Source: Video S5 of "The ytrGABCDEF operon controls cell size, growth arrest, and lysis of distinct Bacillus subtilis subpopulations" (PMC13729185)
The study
The ytr operon encodes putative ABC transporter proteins of uncertain function, previously linked to the cell wall and to cold. The authors compare deletion mutants of the operon with the wild type by microscopy at 37°C, at 24°C and after a shift from 37 to 24°C.

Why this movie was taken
It is one of a set of timelapses, one strain per movie. This strain is GP3206 (ΔytrABE). It lacks the repressor YtrA, so the remaining operon genes are expressed constitutively, and it also lacks the two ATP-binding subunits YtrB and YtrE. Overnight cultures grown at 37°C were diluted and grown in liquid at 24°C for 4 h, re-adjusted to OD600 0.05 and spotted on a thin film of 1.2% agarose/10% LB. Single panel, phase contrast, no fluorescent marker; cells appear dark, and loss of phase density indicates loss of cell content. Filmed at 24°C, one image every 5 min for 6 h (73 frames). Field of view 134.5 µm (1200 pixels); no printed clock or scale bar.

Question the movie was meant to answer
What does each individual cell of this mutant do over the 6 h, in terms of growth, division, size, shape and phase density?

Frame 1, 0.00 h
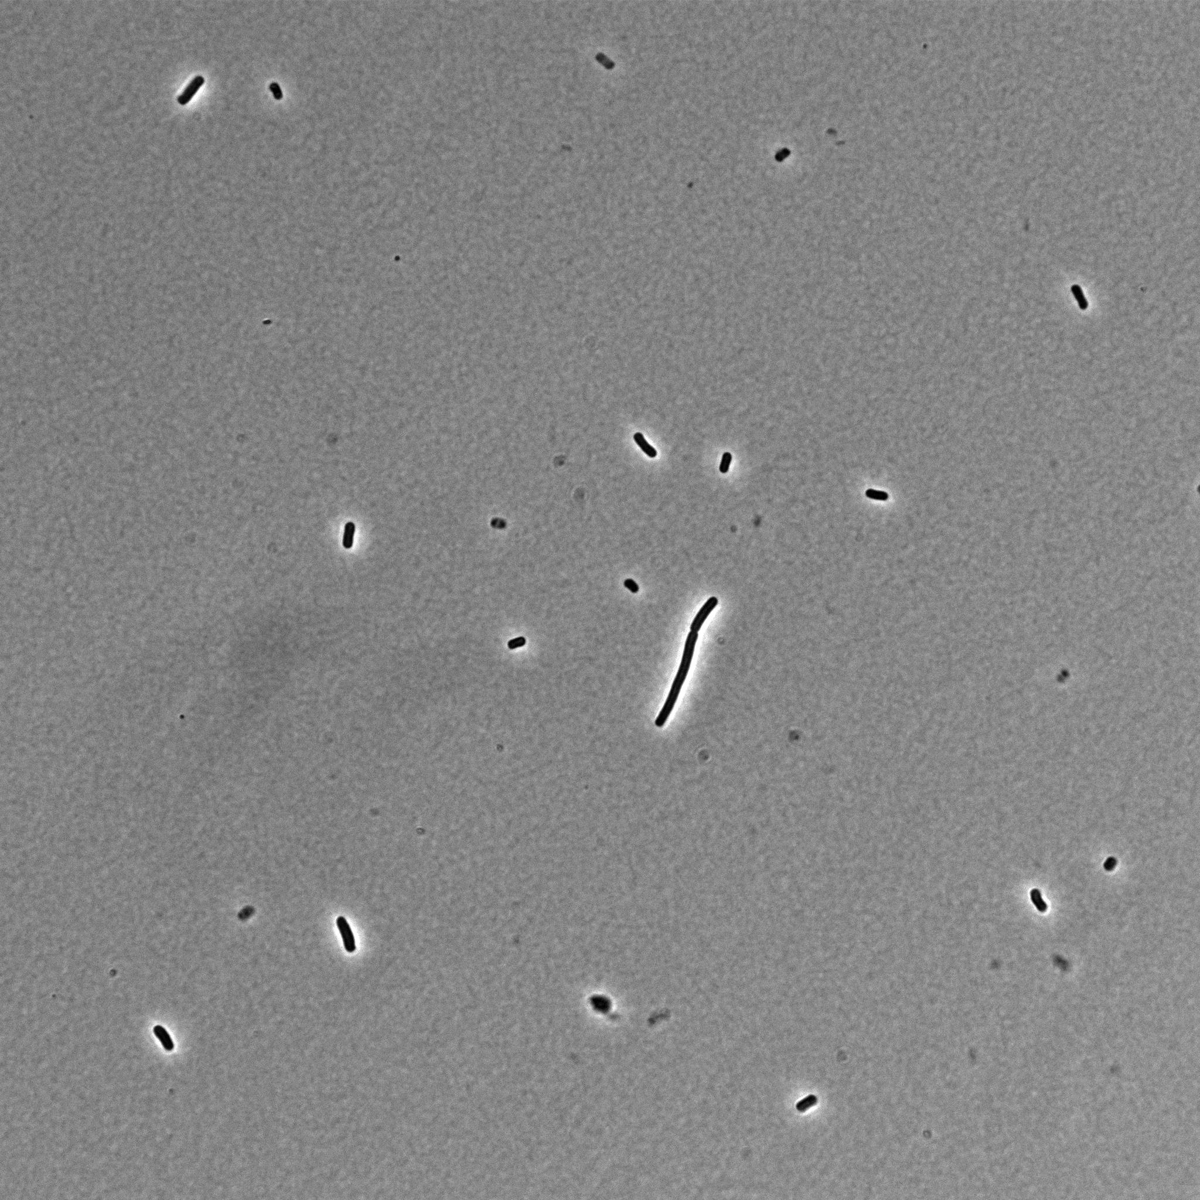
These are Bacillus subtilis rods, each a turgid cell held in shape by a thick peptidoglycan wall. Normally, the Rod complex and penicillin-binding proteins insert new wall along the cylinder while autolysins open the old wall. FtsZ then directs a mid-cell septum, and daughters separate when autolysins split it. ΔytrABE cells lack the repressor YtrA, so the rest of the operon is constitutively expressed, including the membrane and substrate-binding parts of a putative transporter, but without the ATPases YtrB and YtrE. The movie asks whether individual cells can still coordinate growth, division and envelope integrity at 24°C.

After 4 h in the cold the population is already mixed. Most cells are short, isolated rods of about 2–4 µm, dense and therefore retaining their contents. One chain of about 15 µm has a clear constriction separating a 4 µm unit from an 11 µm one, so these cells kept elongating but have not separated; septa without constriction would be invisible here. A few short bodies are pale, probably cells that have lost cytoplasm, and one dense body is irregular and wide, perhaps a misshapen cell or a clump. A single frame cannot show which rods are growing, or whether the short ones are arrested, lagging or recently divided.

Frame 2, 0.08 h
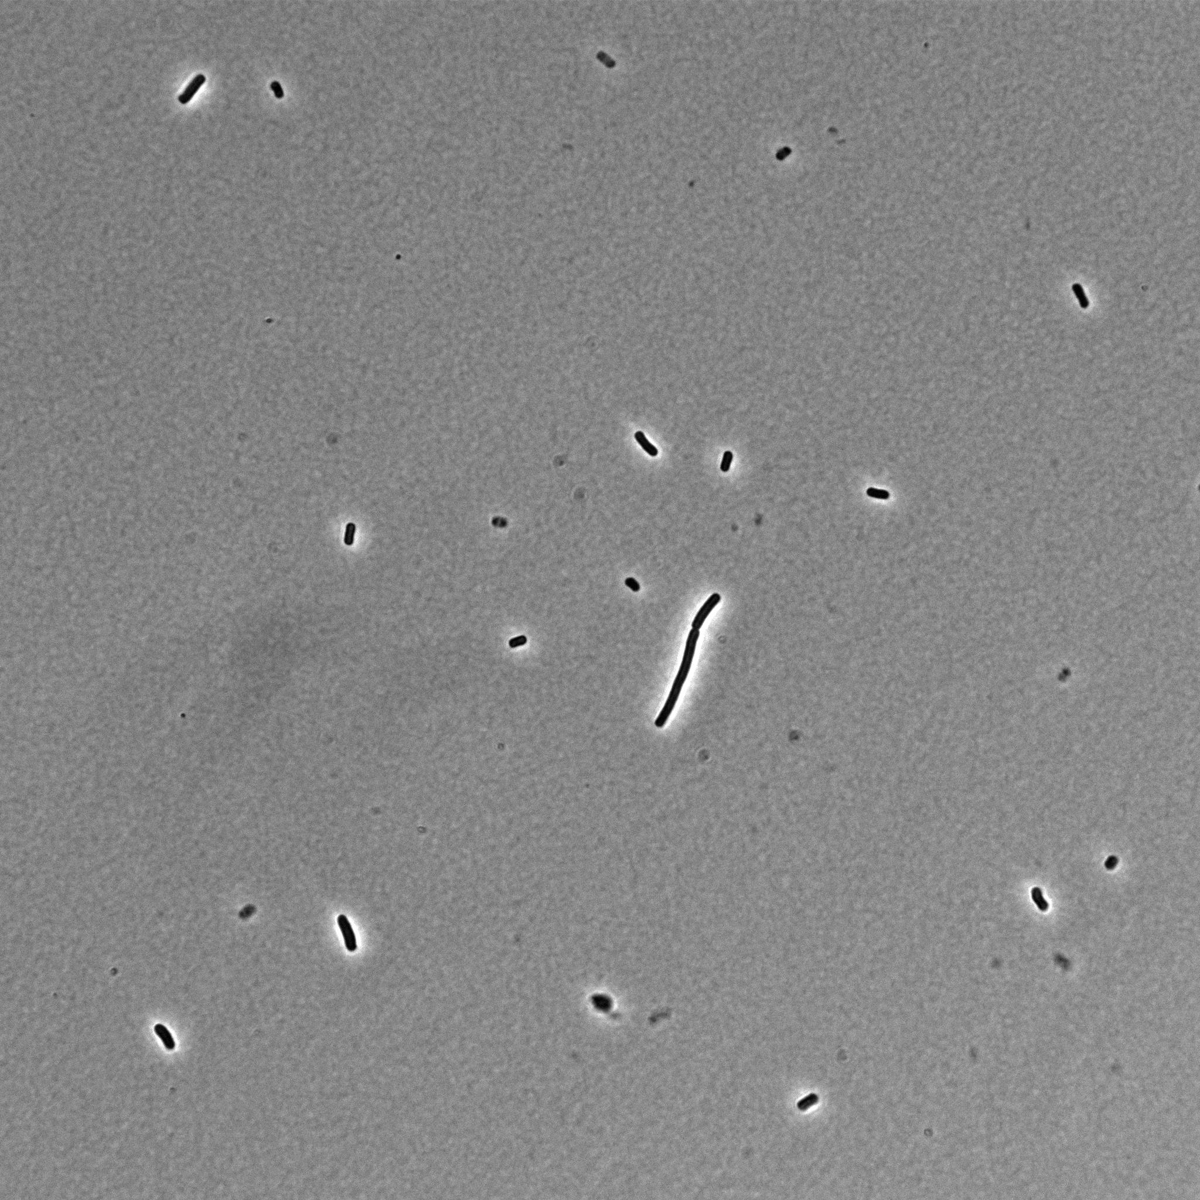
The chain is probably already elongating. After allowing for a slight drift of the whole field, its two ends lie roughly 0.5 µm farther apart, about 3% of its length in 5 min. If that rate is real and holds, the chain would double in somewhat under two hours, which is plausible for B. subtilis at 24°C, but one interval this close to measurement error needs confirming. Steady lengthening at constant width would mean that these cells still insert wall along the cylinder while turgor stretches it. The constriction between the two units persists, with no separation.

One dense rod to the left of the chain does the opposite: it shrinks abruptly from about 2.9 to 2.4 µm and becomes slightly thinner, while staying dark. A loss of a sixth of its length in 5 min is far too fast for wall turnover, so it probably lost turgor and its stretched wall recoiled, without yet releasing much of its contents.

The other short rods show no clear growth, constriction or loss of phase density. A slow-growing 3 µm rod would gain only about 0.1 µm in this time, so they cannot yet be called arrested. The pale bodies also stay pale, consistent with cells that had lost content before filming began.

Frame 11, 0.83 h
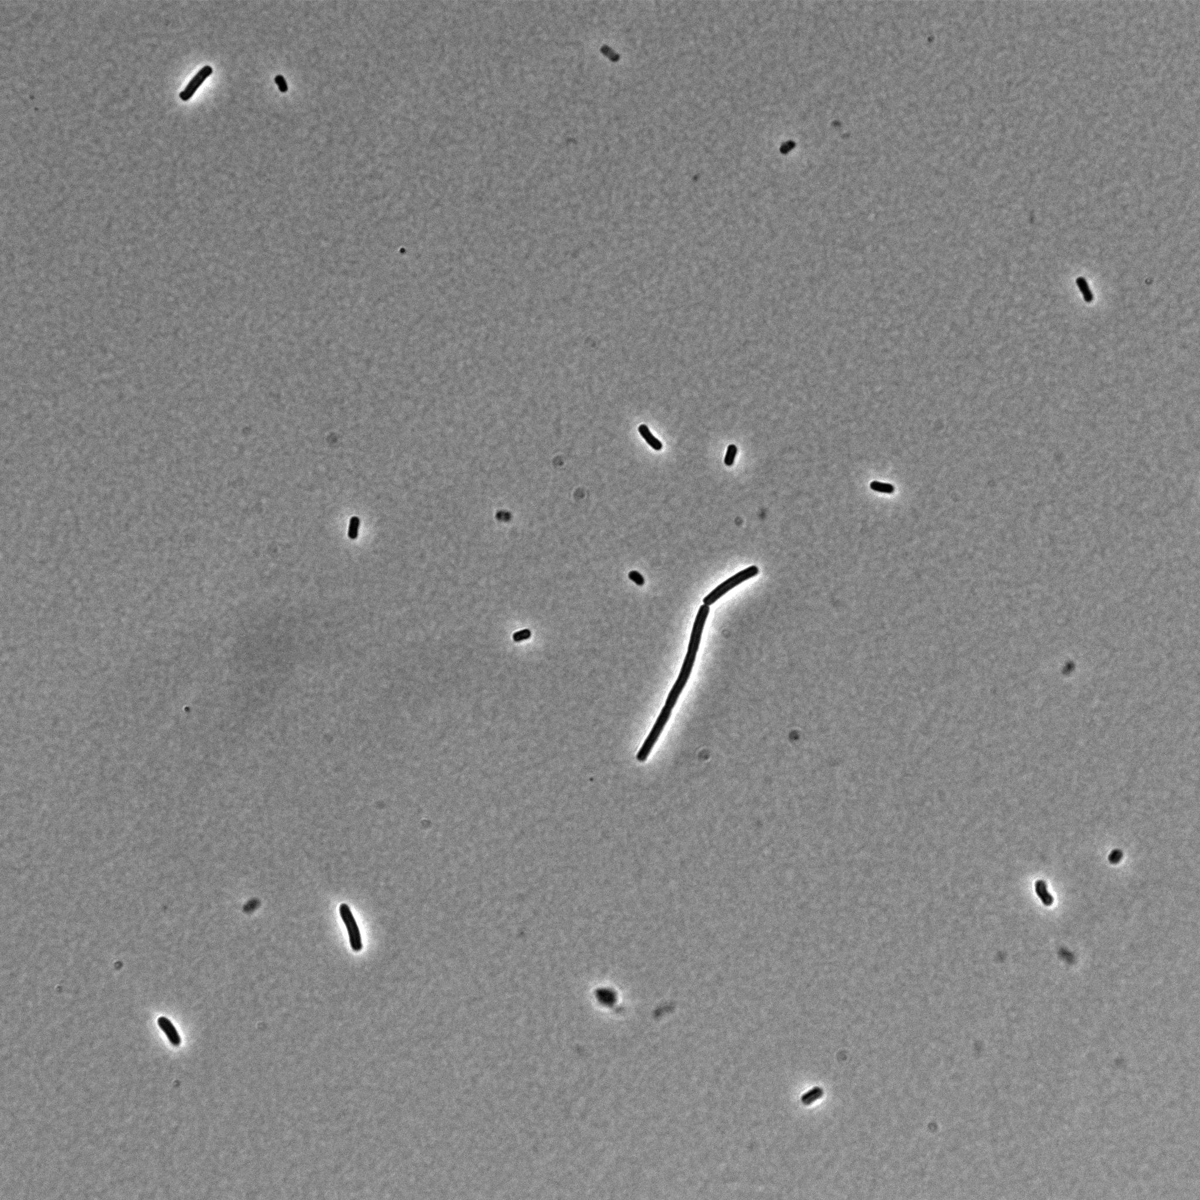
The chain is growing fast, which confirms the tentative elongation: it has gone from about 16 to 25 µm, with the short unit from about 4.4 to 6.8 µm and the long one from about 11 to 19 µm. That is a doubling time of about 65 min, so the earlier estimate of nearly two hours was too slow. Near-constant width means wall is being added along the cylinder and shape is maintained. The long unit now shows shallow notches, probably new septa starting to split. At the old junction the short unit pivots progressively, as if growing cells pushing against agarose friction buckle at their weakest link; whether they remain attached is unclear.

Two of the larger isolated rods also elongate, one from about 4.4 to 5.7 µm and the other by roughly a quarter, probably leaving lag. A third, in the lower left, gains about a tenth, and the bent rod on the right perhaps slightly less, so slower outgrowth may already have begun in both. The remaining short rods show no clear growth despite staying dense, so growth varies among genetically identical cells. The rod that shrank earlier neither recovers its length nor pales. No cell clearly lyses.

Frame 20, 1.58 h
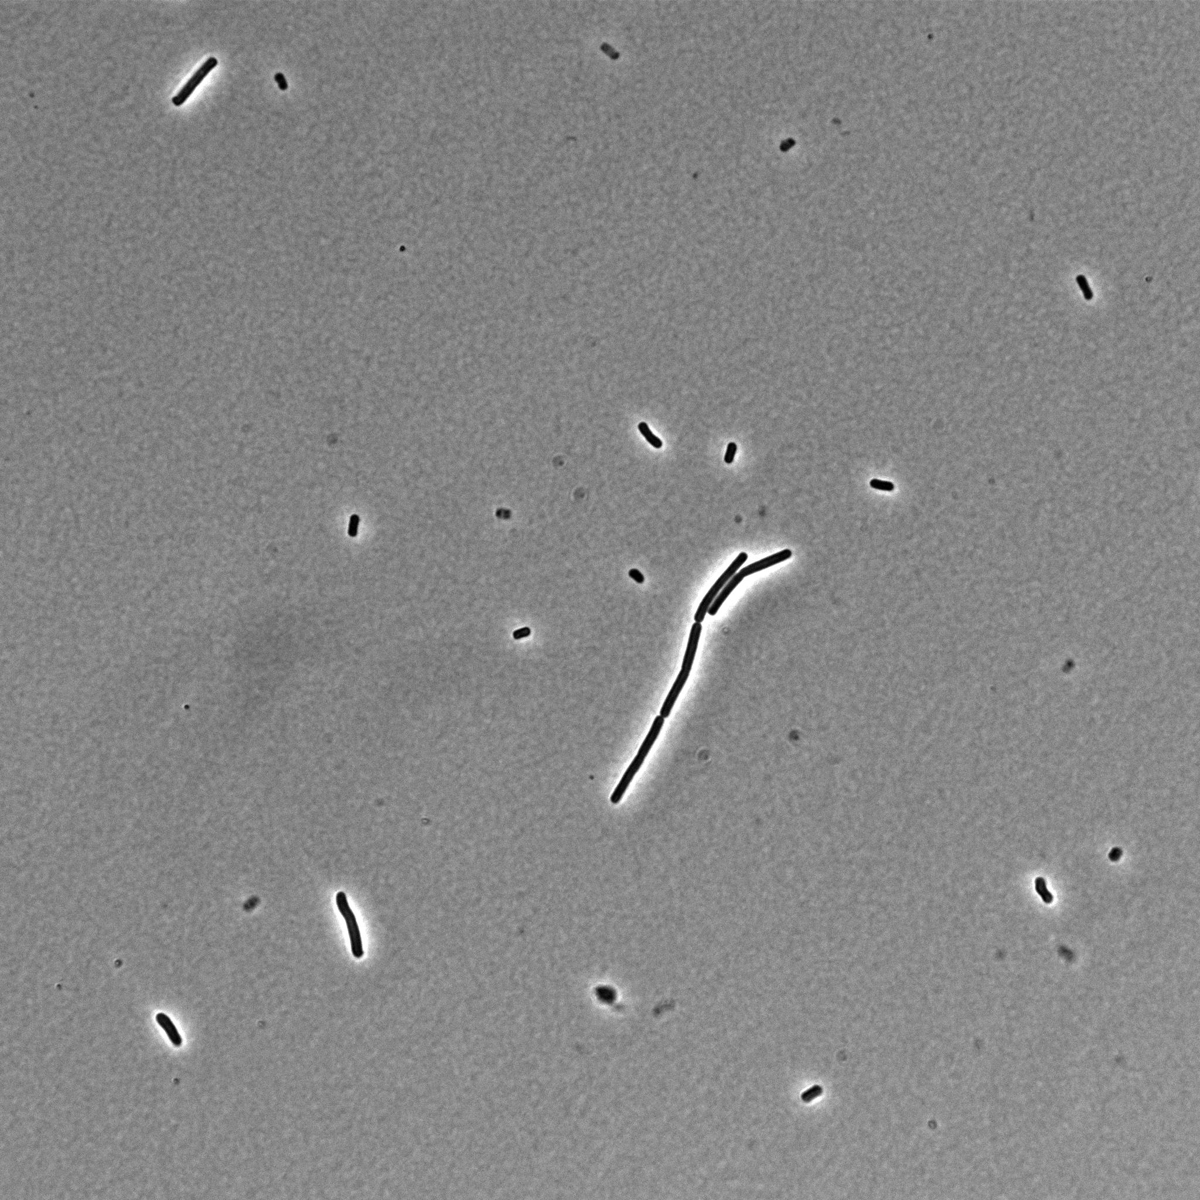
The chain cells keep lengthening and are now splitting their septa, so cell separation works in this lineage. The long unit grows from about 19 to 30 µm. Its shallow notches deepen into clear constrictions, confirming they were division sites, and define three segments of roughly 9–11 µm. The former short unit grows from about 6.8 to 11 µm. Both double in about 60–65 min, at steady width and phase density.

The old junction comes apart at about 1.33 h, settling whether the units were still attached. Their new poles slip past each other and overlap side by side by 1.50 h, probably because autolysins had thinned the septal wall and growth against agarose friction broke the remaining link. A kink midway along the separated unit probably marks its next septum.

The two growing isolated rods reach about 7–8 µm without visible division, doubling in roughly 95 min, faster than before and so consistent with emergence from lag. The lower-left rod follows more slowly: it gains a further fifth and is now about a third larger than at the start. Most other short rods stay dense but do not measurably grow: dormant, in long lag, or dead without leaking.

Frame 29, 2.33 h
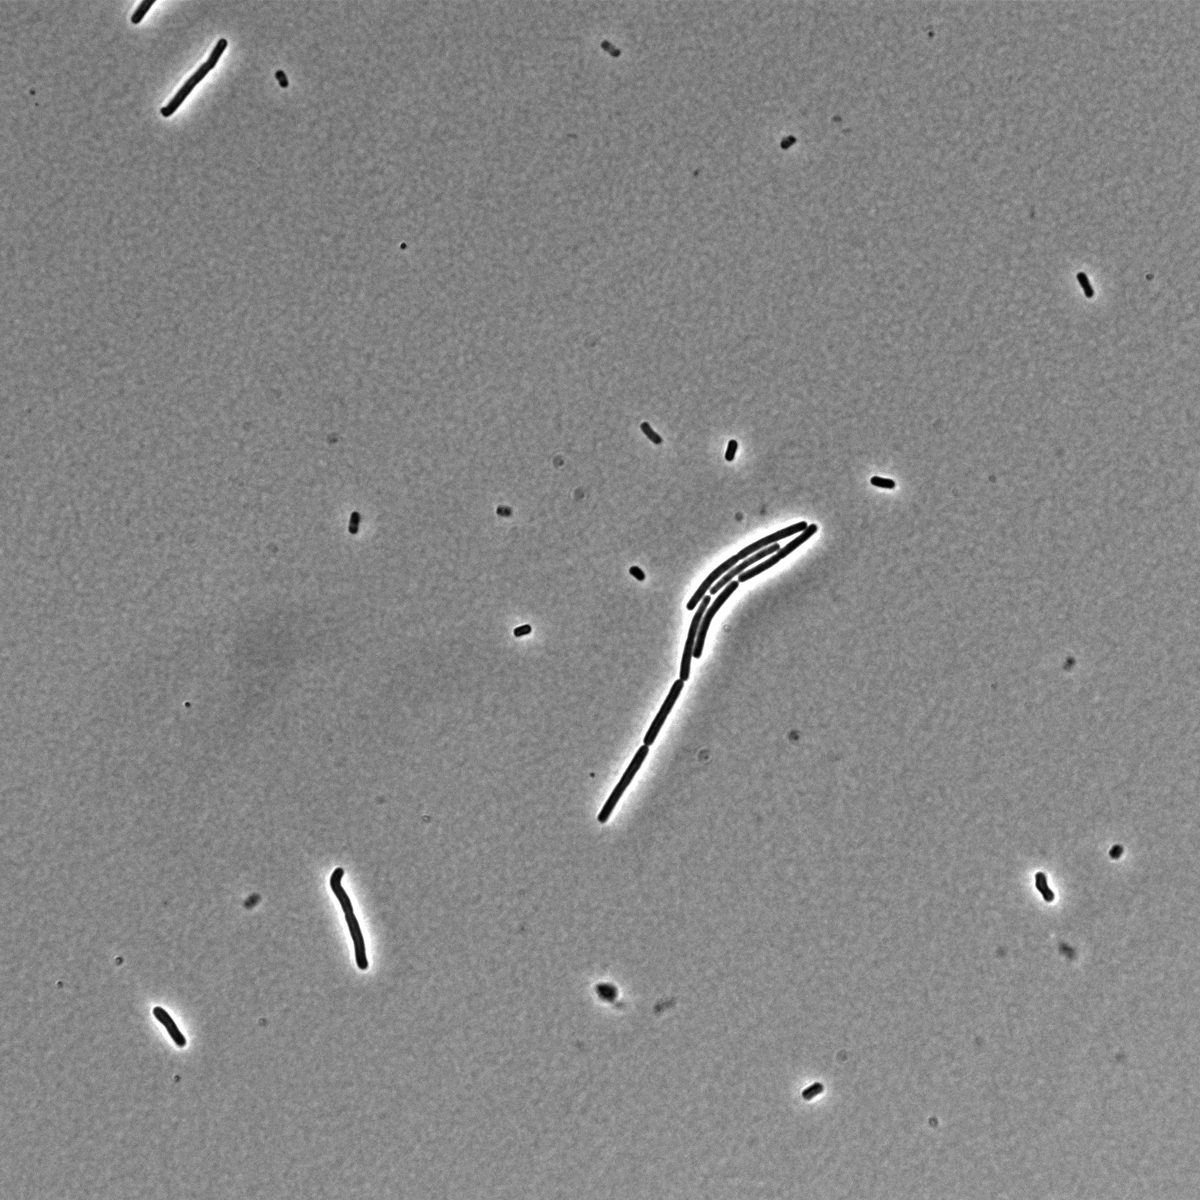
The growing lineage keeps doubling about hourly: total length of its cells rises from about 41 to 71 µm at steady width. New constrictions appear around 2.0 h in the two lower chain segments and at the separated unit's kink, supporting that kink as a division site. The uppermost segment breaks from the chain between 1.83 and 2.0 h, and its neighbour slides in alongside, as continued elongation packs daughters together. One sandwiched cell looks paler, but overlapping halos could explain that.

Two of the isolated rods fail abruptly. The one just above the lineage had been lengthening very slowly, by about 5–8% since the start. Between 1.83 and 1.92 h it contracts by about 17%, from 3.4 to 2.9 µm, and pales in the same 5 min. Turgor and contents therefore go together, as expected if its membrane fails and the stretched wall recoils. The rod to its left, which had shortened without paling at the very start, loses phase density between 2.25 and 2.33 h with no further shortening, so there the probable loss of turgor preceded the loss of cytoplasm by over two hours. Neither swells first; phase contrast cannot show whether autolysis or membrane failure began it.

The two growing isolated rods reach about 11–12 µm, doubling in roughly 70 min, with bends but no clear separation. A third lengthens from about 4.6 to 5.6 µm, continuing its slow, accelerating outgrowth, and the bent rod on the right is now about a quarter larger than at the start.

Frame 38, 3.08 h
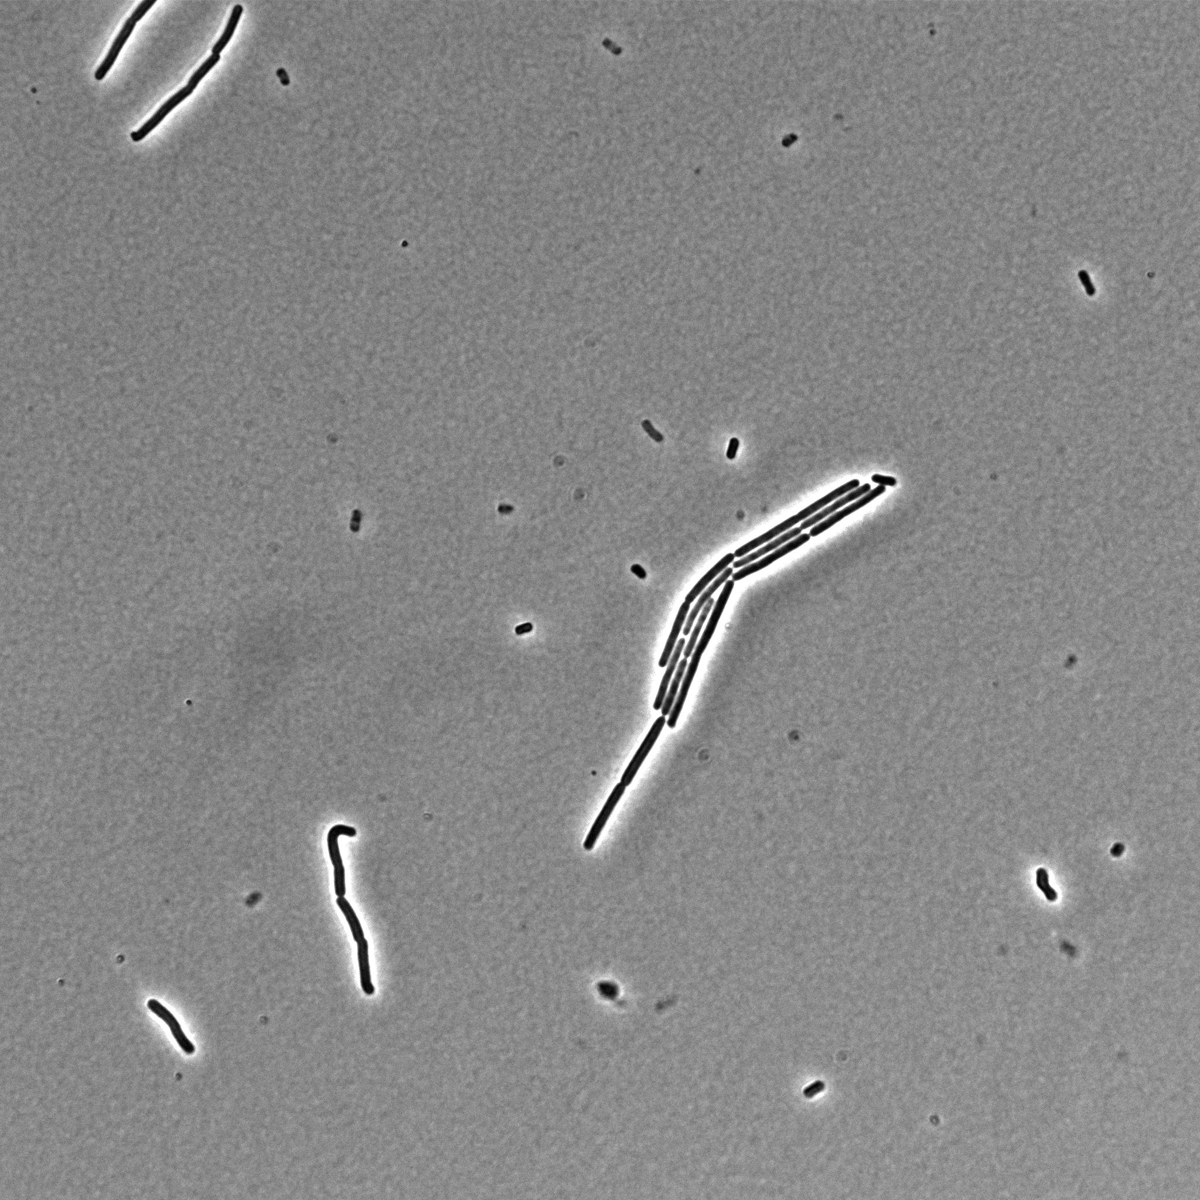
The growing lineage keeps converting elongation into division and separation: its total cell length rises from about 71 to roughly 125–130 µm, a doubling time near 55 min, at steady width. Two more junctions yield, one around 2.67 h and the next between 2.83 and 3.00 h. Each freed cell slides into the pack, while the terminal cell becomes two constricted segments. The wait between a visible constriction and parting varies: the junction that yields at 2.67 h was already notched at 0.83 h, nearly two doublings earlier, whereas the next one waited about one. Cells thus remain linked for a variable time, then shed from the chain.

The two isolated growers reach about 20–22 µm, doubling in 50–60 min, so they have caught up with the lineage. Their bends now sharpen into junctions, probably septa whose daughters are starting to part; one end stays hooked, perhaps pinned by agarose. The lower-left rod grows from about 6 to 8 µm, and the bent rod on the right is now about 1.6 times its starting size, so it too has left lag.

Paleness now marks newly enclosed cells while earlier ones look darker, favouring halo overlap over leakage. One short rod beside the upper-left chains fades gradually without shrinking or being touched, which suggests a slow leak. The other dense dormant rods neither grow nor clearly pale, even one that the lineage reaches.

